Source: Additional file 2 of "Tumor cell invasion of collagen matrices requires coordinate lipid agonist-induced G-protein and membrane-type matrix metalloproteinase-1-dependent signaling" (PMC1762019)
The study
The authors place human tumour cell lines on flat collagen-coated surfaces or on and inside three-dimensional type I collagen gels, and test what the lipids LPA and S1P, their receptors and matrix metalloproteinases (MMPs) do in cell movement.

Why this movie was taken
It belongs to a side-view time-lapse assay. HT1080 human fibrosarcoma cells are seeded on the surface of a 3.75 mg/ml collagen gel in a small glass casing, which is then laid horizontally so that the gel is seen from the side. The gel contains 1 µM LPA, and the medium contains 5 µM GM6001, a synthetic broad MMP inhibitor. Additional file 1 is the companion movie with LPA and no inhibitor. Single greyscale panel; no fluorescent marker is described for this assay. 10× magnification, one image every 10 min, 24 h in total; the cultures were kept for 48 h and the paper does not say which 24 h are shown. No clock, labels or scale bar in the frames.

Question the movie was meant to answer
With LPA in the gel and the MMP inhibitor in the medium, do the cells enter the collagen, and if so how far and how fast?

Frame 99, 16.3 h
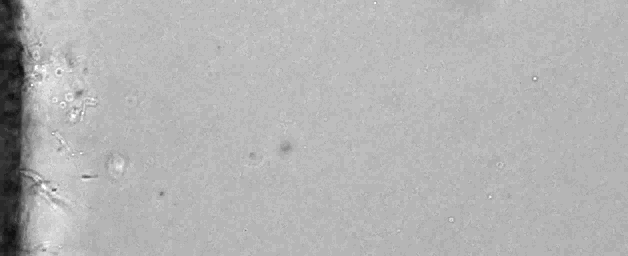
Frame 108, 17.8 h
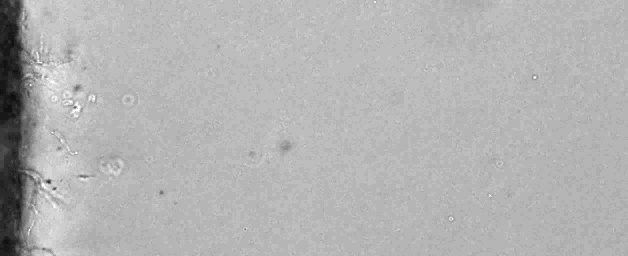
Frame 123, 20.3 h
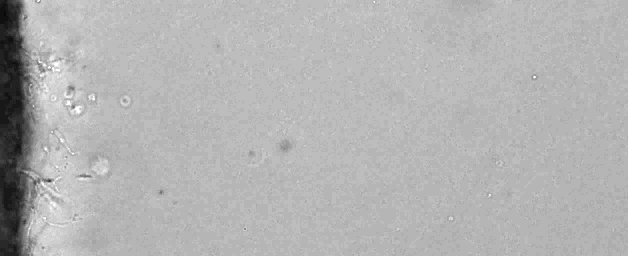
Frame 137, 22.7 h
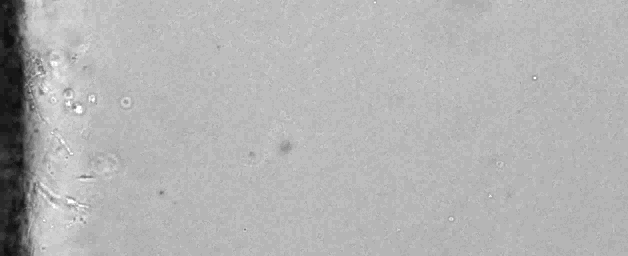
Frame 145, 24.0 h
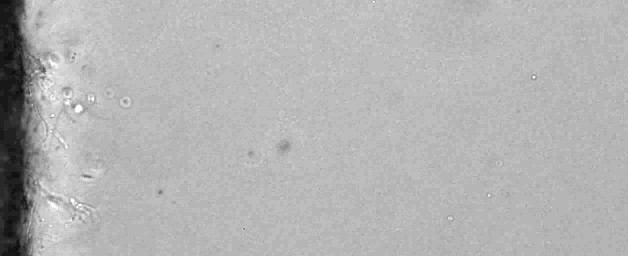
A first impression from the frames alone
The lower cell's long-lived link to the surface is lost as a small profile moves inward. Seen: the lower cell's processes leave the surface at nearly the same point from 0 h to about 20.5 h. The connecting segment is faint by 21.2-21.8 h and cannot be seen by 22.5 h. What remains starts clearly inside the gel, and its beaded leader moves inward over the same period. The notes followed the leader and the fading dark body but not the loss of this base. Inference: this may be rear release, the step that earlier protrusions lacked, so part or all of a cell may finally have entered the uncut gel. If so, detaching from the surface layer, and not only pore size, may limit entry. Pinching off or defocus of the base would look similar.

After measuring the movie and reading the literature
A fading link, but no proven cell entry
In one tumour cell process, the strand that joined it to the gel surface for most of a day faded at the end, but a nearby small piece had made most of its forward move while the strand could still be traced, and nothing shows that a cell let go and entered.

With LPA in the gel and MMPs blocked, HT1080 cells send processes into collagen but, by the paper's measure, do not invade. Did one lower cell finally let go of the surface and go in? The tests that would decide (nuclear label, z-stack, laser cut) cannot be run on this file, and this is one strand in one movie.

The fading is real. An arc joining the cell layer to a stalk in the gel kept most of its reference contrast until frame 126, then fell near the texture floor by frame 136. Drift and whole-field focus do not explain it. But the loss is untidy: contrast partly recovers at frame 130, the arc beats all 13 shifted control paths at frames 133 and 135 (22.3 h), fails at 139, and beats them again at 141. Meanwhile the dark layer's edge moves about 5 px onto the base and the region darkens. Hidden, thinned and severed cannot be told apart.

What remains in the gel is mostly a stalk that was there for hours and does not move. The leader is a separate beaded process that appears around frames 122-124, while the arc was strong. Its tip advances about 25 px between frames 130 and 136; 11-18 px of this came while the arc was still traceable, the rest at the step when it was being lost, and afterwards the tip shows no clear trend. One result goes the other way: the leader's rear keeps shifting inward by about 5-9 px after the arc is lost. Release would do that, but so would retraction or a pinched-off piece.

Two other events in this movie look similar without cell entry: a piece left the same tip at frames 60-65 and then stayed nearly in place for over 12 h with the arc intact, and a lower thread faded, leaving a static remnant. In the TIMP-1 movie, where cells do invade, a real separation shows an obvious cell body; none is seen here. None of the 3 side-view companions showed a matched event, by eye. In embedded cells with GM6001, nuclei stay roughly in place while processes change.

The source text does not mention base loss. Protrusions without nuclei in dense collagen under GM6001 are published (PMC10753497), and rear release is already a named step in confined HT1080 migration (PMC6627020). The ordinary reading fits: a protrusion or fragment in uncut gel whose base fades from view. That detachment limits entry is untested.

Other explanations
1. Rear release with entry of part or all of a cell, nucleus included (finder's idea): about 6%. For: arc loss and continuing inward shift of the leader's rear. Against: most tip advance comes first; stalk does not travel; no body seen. n = 1.
2. Pinching off of a cytoplasmic piece: about 40%, in the preferred group. For: 2 nearby detached-looking pieces that became static; leader rear moves inward. Against: out-of-plane threads are invisible; pinching itself is not seen.
3. Base present but hidden or defocused: about 35%, in the preferred group. For: recovery at 130, strong at 133-135, ridge again at 141; dark edge and haze advance. Against: neighbouring stalk keeps its contrast.
4. Whole-field focus, drift or splice: under 5%. No cut or matching step found.
5. Death or breakdown of the process: about 14%. For: static round bodies in the upper cluster late on (given frames). Against: the leader still changes shape.

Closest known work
Nearest: PMC10753497 (opened at passages): in high-density collagen with 5 uM GM6001 only cytoplasmic protrusions, not nuclei, appear in the matrix. Same inhibitor, dose and outcome; MV3 spheroids in an interface assay; no base loss in the passages read.
PMC6627020 (opened at passages): HT1080 in collagen with GM6001; rear release with nuclear recoil is a named step, and dependence of the oscillations on rear detachment is posed as a question. Differs: 1.7 mg/ml collagen, labelled cells.
PMC6863396 (opened at passages): rear retraction in 3D matrix by caveolae and RhoA; other cells, no surface entry.
PMC11473597 (search abstract only): migrasomes left at retraction fibres; a resemblance, untested.
Left as new: only one unlabelled strand fading, with no demonstrated meaning.

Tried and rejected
Leader rear/tip by background difference or plain threshold: rejected, stalks contaminate the mask. Stalk-masked centroid is noisy at frames 136 and 144. Path-front before frame 130 is set off by a fixed speck. Changed-zone rear in a check jumps back to 18-20 px at frames 136, 137, 140 and 142, so only clean frames were used and the rear motion is approximate. Raw variance along the arc path fell only modestly because the dark edge adds variance. My earlier wording that the leader 'nearly stops' once the arc is lost was narrowed to its tip. Needle motion after frame 78 is partly shape change. No pixel calibration, so distances stay in pixels. Fragment searches gave no direct match.

